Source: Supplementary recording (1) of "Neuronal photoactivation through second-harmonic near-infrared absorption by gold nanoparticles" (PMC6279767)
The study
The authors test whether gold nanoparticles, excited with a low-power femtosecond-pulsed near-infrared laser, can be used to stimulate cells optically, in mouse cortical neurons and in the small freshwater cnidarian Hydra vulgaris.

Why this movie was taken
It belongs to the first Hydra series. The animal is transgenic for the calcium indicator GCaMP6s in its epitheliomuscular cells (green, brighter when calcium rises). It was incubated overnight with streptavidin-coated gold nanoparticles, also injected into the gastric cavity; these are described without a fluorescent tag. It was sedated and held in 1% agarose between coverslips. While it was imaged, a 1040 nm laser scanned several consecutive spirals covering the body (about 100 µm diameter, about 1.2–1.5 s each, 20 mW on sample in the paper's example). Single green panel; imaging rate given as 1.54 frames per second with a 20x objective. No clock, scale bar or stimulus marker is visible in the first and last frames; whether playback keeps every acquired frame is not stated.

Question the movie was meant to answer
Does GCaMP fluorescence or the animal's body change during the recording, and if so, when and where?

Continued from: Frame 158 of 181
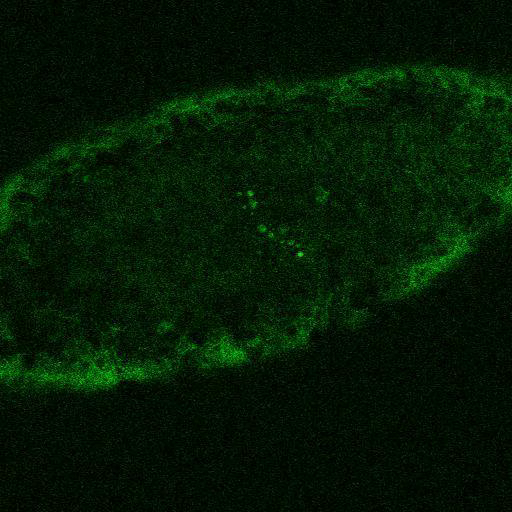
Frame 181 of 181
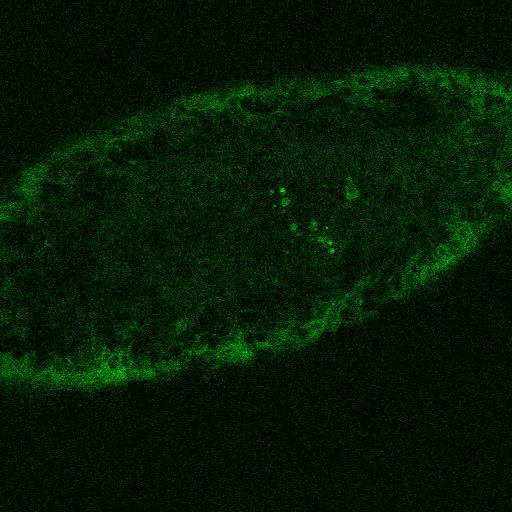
The epithelium ends near resting calcium, while the column goes on shortening slowly on one side and the tissue inside it keeps sliding toward the end opposite the cut-off one. Over about 15 s the mid-column specks advance steadily and nearly keep their spacing to the cell-sized patch beside them, which sharpens into a rim around a darker centre, probably a vacuolated cell. This favours attachment to inner wall tissue over loose gut contents. Neighbouring specks brighten and dim in opposite ways, so slight depth changes are likelier than calcium signals.

The upper flank from the cut-off end to the middle keeps moving almost as far as the specks, and the visible edge at the cut-off end draws inward, while the opposite end holds. That flank loses about another 6% of its length. The lower flank moves less and more evenly, and its notch smooths out, perhaps unfolding or leaving focus. Slow muscle tone or passive pull could drive this, as in the creep that opened the recording.

No sheet-wide rise follows the second. The first rise began before its sweep, two earlier and four later sweeps failed, and only the second rise falls late in a sweep or just after it, so laser triggering remains unproven.

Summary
Hydra's body wall is two layers of epithelial muscle. In other work, gap junctions and nerve nets let these cells fire together, and calcium couples firing to contraction. Times assume every frame was kept at 1.54 per second. The sedated column began with dim GCaMP6s and shortened slowly by about 7%. At about 18 s (frame 29), bright cellular patches appeared mid-column and toward the cut-off end, joining into a band one frame later. The band then shortened for several seconds, with cross-axis striations, while GCaMP6s faded slowly. A second rise along the band came at about 27 s (frame 42), followed by another small contraction; shortening from frame 30 to 52 totalled roughly a tenth. From about 36 s the wall re-lengthened, with some sliding. By about 72 s (frame 112) the signal was near its starting pattern. From about 80 s motion reversed, and the upper flank shortened again without a new sheet-wide rise through 117 s.

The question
Partly answered. GCaMP6s fluorescence clearly changed: it rose across much of the imaged column in frames 29–30 and again in frame 42, outlasted the stray light, and faded over about 20 s. Focus shifts contributed, but a real calcium rise is the best reading. The body changed within a nearly fixed outline: shortening followed both rises, then relaxation.

Laser causation is unproven, and doubtful for the first rise. Eight sweeps of about 1.5 s came every 6 to 7 s, starting in frames 9 (unmarked), 19, 29, 39, 50, 60, 71 and 81. Sweeps 1, 2 and 5 to 8 brought no rise. The first rise was already visible about 0.1 s before the third sweep's light began. The second fell near the end of the fourth sweep or just after it, but sweeps filled almost a quarter of that period, so chance overlap is not remote. No nanoparticle-free control is shown.

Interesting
1. Cross-axis striations sharpened with the first rise and outlasted the peak signal, while the band kept shortening. They could be ectodermal wrinkles or circumferential endodermal fibres. I moderately favour wrinkles. Layer-specific GCaMP with labelled actin, imaged in depth, would separate them.

2. The two rises, about 8 s apart, may be spontaneous contraction pulses, whose spacing within bursts is 2 to 7 s in other work (PMC8144215), or a build-up of stimulation followed by fatigue. In the paper's second Hydra recording, single cells lit up one after another during the second and third marked periods without recruiting the field, which looks more like local laser action than the sheet-wide events here. Confidence is low. Randomised sweep timing, sham sweeps, longer rests and nanoparticle-free animals would test this. The stray light, strongest when the tissue was bright, is probably GCaMP6s excited by the beam itself.

3. Slow shortening at the start and again from about frame 135 occurred without any sheet-wide calcium rise, and specks inside the column slid further than the wall around them. Weak tone below detection, passive pull, or the inner layer shifting relative to the outer could explain this. Confidence is low to moderate; depth drift and gut contents remain possible. Volumetric imaging with each layer labelled, plus spectral identification of the specks, would help.

